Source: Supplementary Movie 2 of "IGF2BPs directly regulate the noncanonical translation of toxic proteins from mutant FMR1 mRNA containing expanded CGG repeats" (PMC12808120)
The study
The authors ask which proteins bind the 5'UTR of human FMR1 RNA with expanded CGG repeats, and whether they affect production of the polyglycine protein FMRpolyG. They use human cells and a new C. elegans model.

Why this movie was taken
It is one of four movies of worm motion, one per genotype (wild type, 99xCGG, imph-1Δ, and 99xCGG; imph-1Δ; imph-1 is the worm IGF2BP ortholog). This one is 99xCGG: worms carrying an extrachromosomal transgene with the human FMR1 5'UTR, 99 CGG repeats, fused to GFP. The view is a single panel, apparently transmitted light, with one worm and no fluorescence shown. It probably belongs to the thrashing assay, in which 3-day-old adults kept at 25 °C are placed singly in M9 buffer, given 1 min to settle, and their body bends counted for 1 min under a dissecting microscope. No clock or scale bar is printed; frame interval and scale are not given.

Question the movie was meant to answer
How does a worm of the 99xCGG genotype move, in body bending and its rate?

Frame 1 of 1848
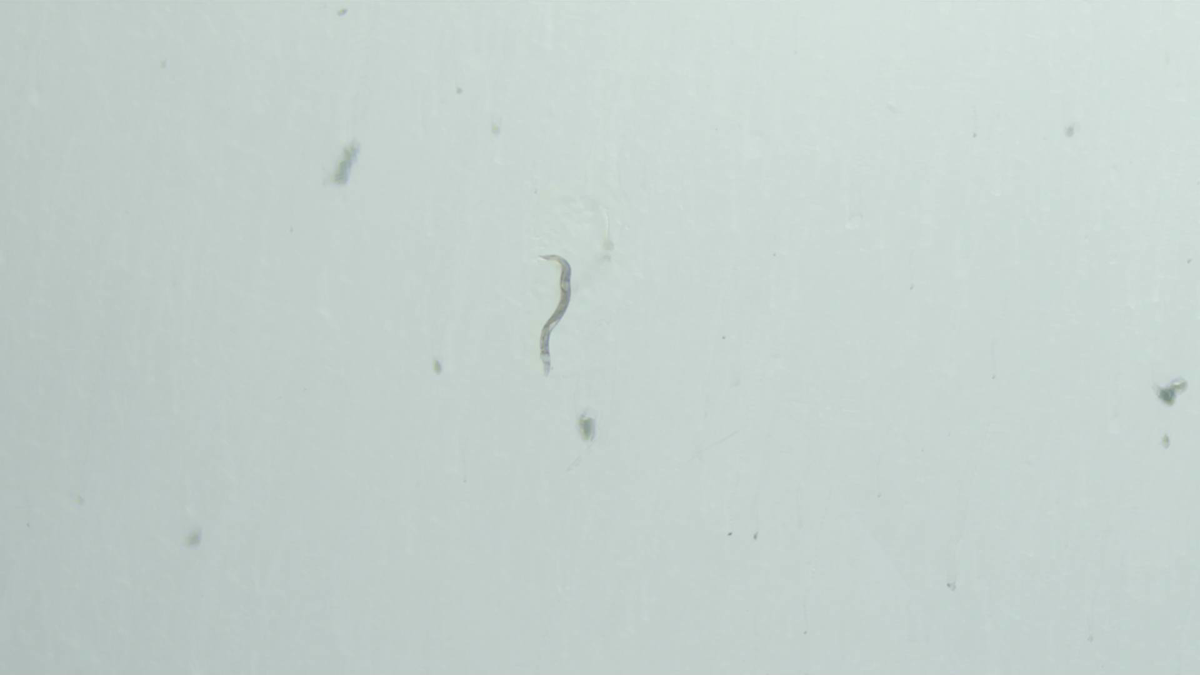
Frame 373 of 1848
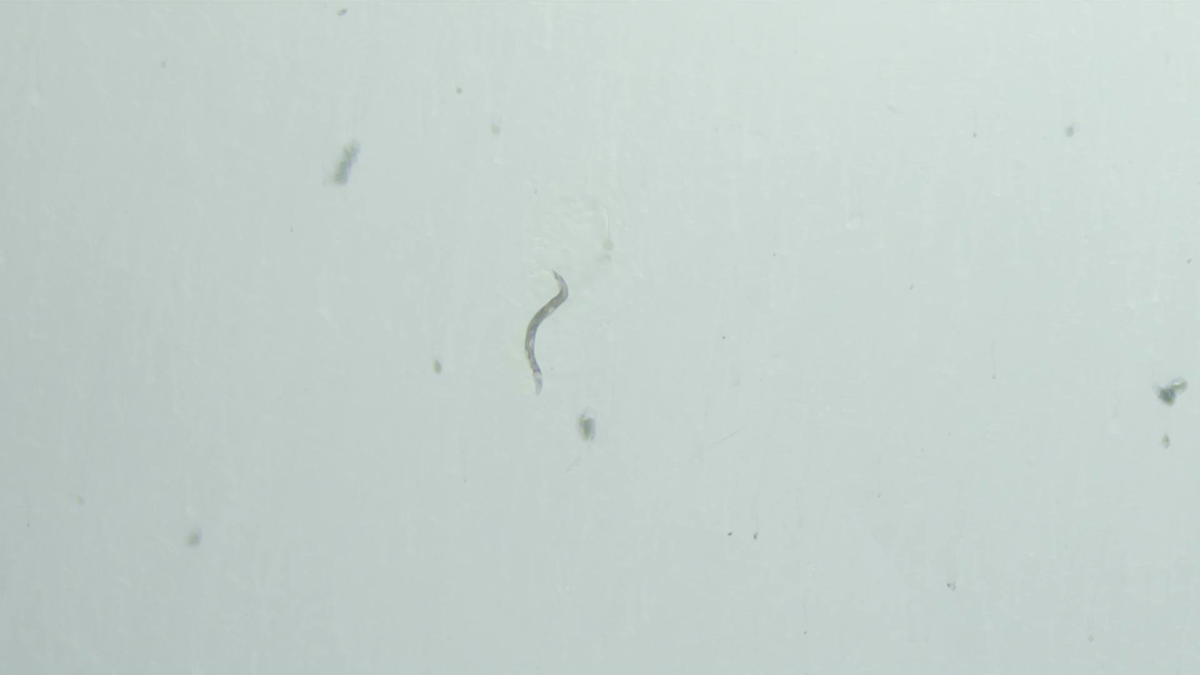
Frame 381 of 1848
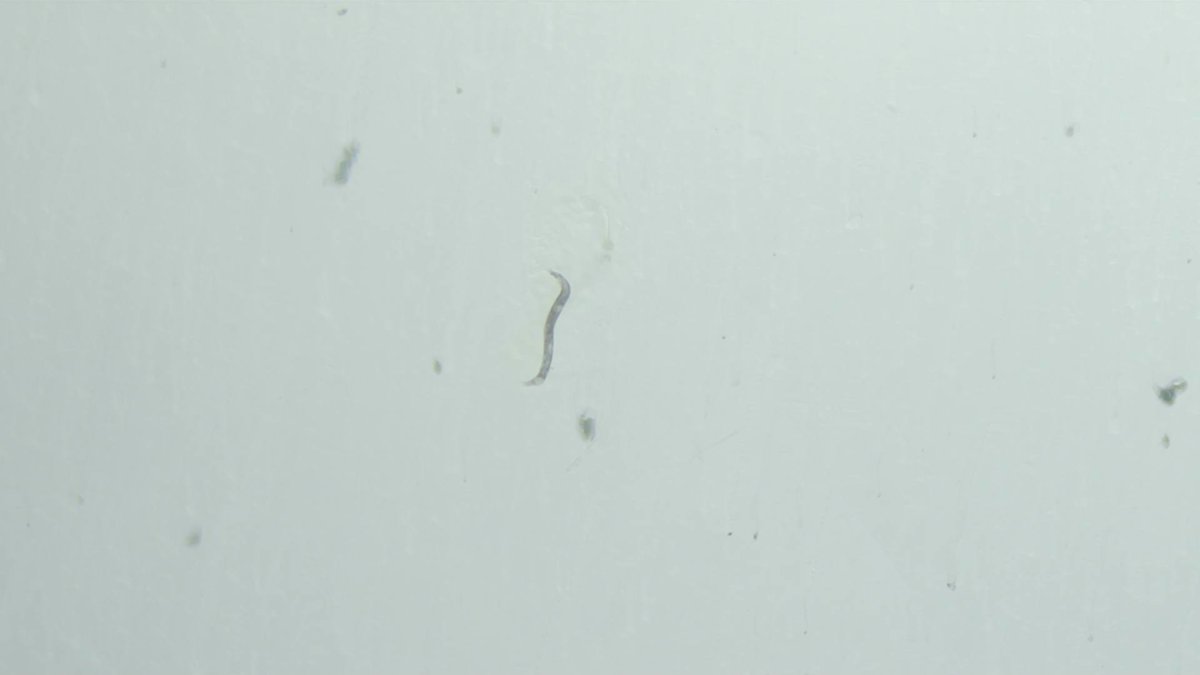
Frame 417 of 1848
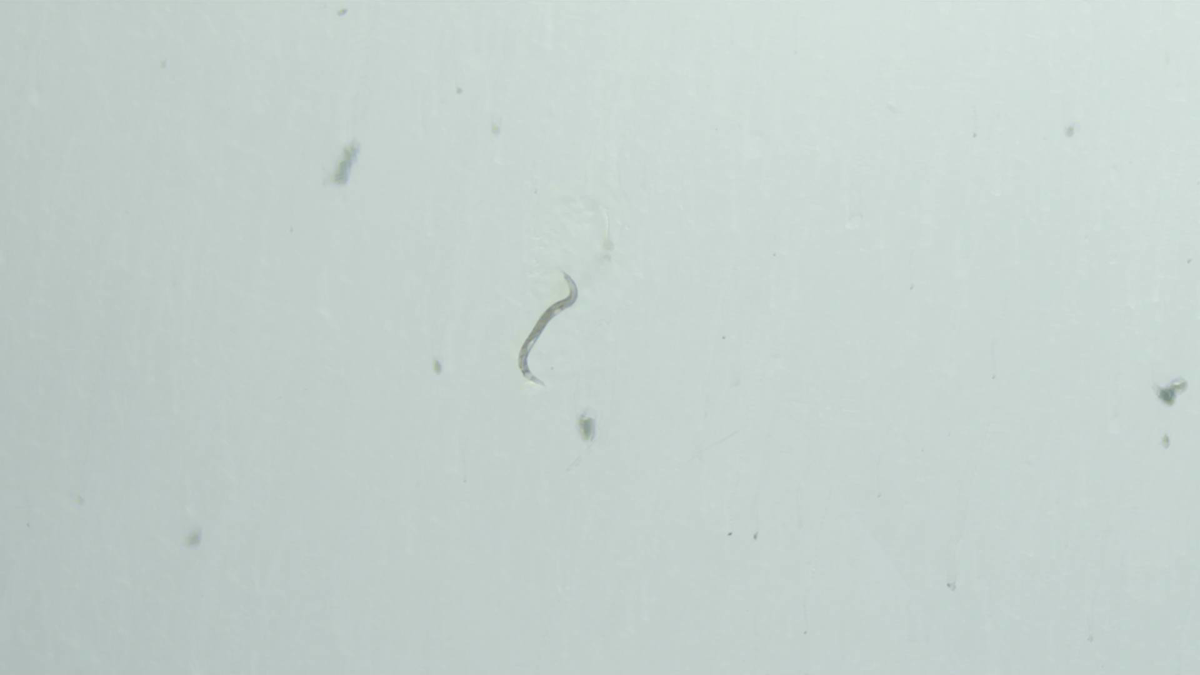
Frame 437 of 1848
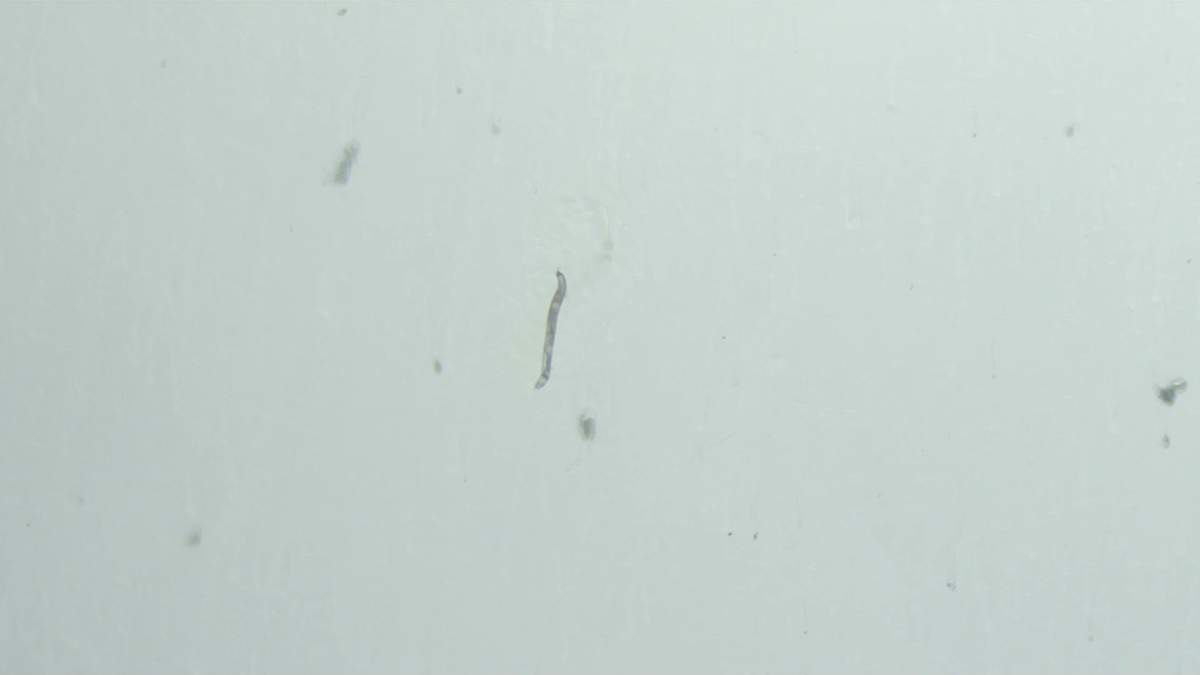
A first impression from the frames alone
Bending waves start strongly at the head but are lost around mid-body. Seen: bends appear at the head, reach mid-body about 20 frames later and shrink, and the tail hook does not follow the head rhythm. Known: the spread of bends relies on stretch feedback and neural coupling, and other work shows that head and posterior circuits can generate rhythms separately. Inference: the head generator appears to run while the posterior either receives no entraining signal or cannot respond. A front-to-rear split is more informative than a lower thrash count, since a count scored at the head would miss it.

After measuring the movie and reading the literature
Worm's swimming wave fades before a hooked tail
In the single CGG-repeat worm filmed, bends start strongly at the head and shrink about sevenfold by two thirds of the body, ahead of a tail bent to one side for nearly the whole movie, while the one main worm filmed for each of three other genotypes carries bends to its tail.

First, what could not be tested. There is 1 published 99xCGG worm, no wild type under matching contact conditions, and no nerve or muscle readout. The pattern is measured; its cause and its link to CGG repeats are not.

I traced the midline in every fourth frame of all four movies. In the 99xCGG worm bends begin at the head, reach mid-body about 16 frames later and shrink: 3.7 per body length near the head, 1.4 at mid-body, 0.5 at two thirds. The tail is bent to one side, median 86 degrees, while the head makes 35 cycles. The fall is gradual and starts well ahead of the hook, so 'boundary' is too sharp.

In clean stretches of the other movies, 3 of 3 main worms (wild type, imph-1Δ, double mutant) carry the wave to the tail. They also dip at two thirds of the body but recover. This compares individuals, not genotypes.

Two results narrow the finding. A weak head-locked signal persists in the rear, about a tenth of head amplitude; from three quarters back it is 2-4 times what tracking leakage gave in a synthetic rigid-rear worm. So the tail is nearly, not wholly, unlinked, and the reader's own refuting condition is partly met, although the phase there does not advance like a clean wave. And the hook is not constant: at frames 425-457 the body shortens and the hook opens, then returns. The rear is not rigid.

Is the rear stuck? A low-drag model given only the worm's shapes predicts rocking of 9-10 degrees; the rear rocks 7-9 and the tail drifts about 78 pixels. Firm pinning is unlikely. But the head tip swings more than the model predicts and the model fits a free control only loosely, so partial contact remains open.

The reader's interpretation, no signal or no response, covers nearly every option. I favour regional imbalance with one-sided tone (about 50%), as inference. Hook strength does not predict mid-body amplitude, so the hook is not shown to cause the fade. Illness or injury of this animal, weak coupling and array mosaicism remain.

The paper reports thrash counts only. Its definition requires a C of head, mid-body and tail, so head scoring is not what Methods describe. The kind of defect is known: CeleST measures this attenuation and asymmetry, and head-rear separation is established. My searches found no such report for CGG-repeat worms. What is new is 1 animal: a lead to test with attenuation scores in many.

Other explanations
1. Lost or weak coupling with otherwise able rear muscle (the reader's first option; about 18%). For: fade begins ahead of the hook. Against: a steady bend of about 86 deg is not what a merely undriven rear would be expected to hold (inference). Not tested.
2. Injury, illness or passive stiffness of this one animal (about 18%). For: n=1; Fig. 7F shows some 99xCGG animals with very low counts. Against: hook opens briefly.
3. Contact or drag partly holding the rear (about 10%). For: slow rhythm (about 51 frames against 21 in wild type), head tip swings more than the free model, late rear rocking about 20% below it. Against: drift of the tail and near-free rocking. No wild type under the same contact was filmed; a pinned-rear model was not run.
4. Ordinary fading along the body (about 2%). The other 3 worms dip at two thirds but recover to rms 2.5-3.0 at s=0.98.
5. Tracking artefact (about 2%). An added rear wave is recovered on a hooked synthetic worm, though its hook was milder (mean 4.9 against 7.5). Tail movements faster than 8 frames per cycle would be missed.

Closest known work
Nearest: PMC4102393 (opened; CeleST). It defines swimming attenuation, the loss of bend range from head quarter to tail quarter, with 100% meaning head active and tail still, and scores asymmetry. Same: this kind of defect and how to measure it. What is left as new: its occurrence, with a one-sided tail hook, in 1 CGG-repeat worm.
PMC5780042 (opened): head and rear rhythms separated by optogenetics and lesions. Differs: there the tail often keeps oscillating; here it nearly stops.
PMC4140470 (opened; no hits for locomotion, motility, uncoordinated, muscle or thrashing): CGG RNA in one pair of sensory neurons alters olfactory adaptation. Same repeat, other behaviour.
PMC12230797 (opened): CUG repeats in body-wall muscle impair motility; the passages read give speed, no front-rear comparison.
Seen in search only, not opened: PMC8560089, PMC3283630, PMC8459179, PMC9051633.

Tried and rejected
- Separate tail rhythm: spectral peaks behind mid-body are slow drift only (256-512 frames). None found.
- Tail fully unlinked from the head: rejected; a weak head-locked signal exceeds surrogates and, at s=0.75-0.92, leakage. The synthetic worm had a milder hook and smaller front waves, so leakage may be underestimated.
- Hook strength controlling mid-body amplitude: no correlation; head amplitude against hook rho -0.36, p=0.11.
- Rear firmly pinned: not supported, but partial contact is not excluded. Modelled net travel also misses observed (16 / 8 / 25 against 22 / 14 / 49 px).
- First synthetic run returned no output; redone in a check.
- A check lag search reversed two control worms and picked alternative cycles in wild type; a check spectral phase used instead.
- Head identity rests on wave direction and the pale front end.
- Whether the event at frames 425-457 is part of defecation was not tested.

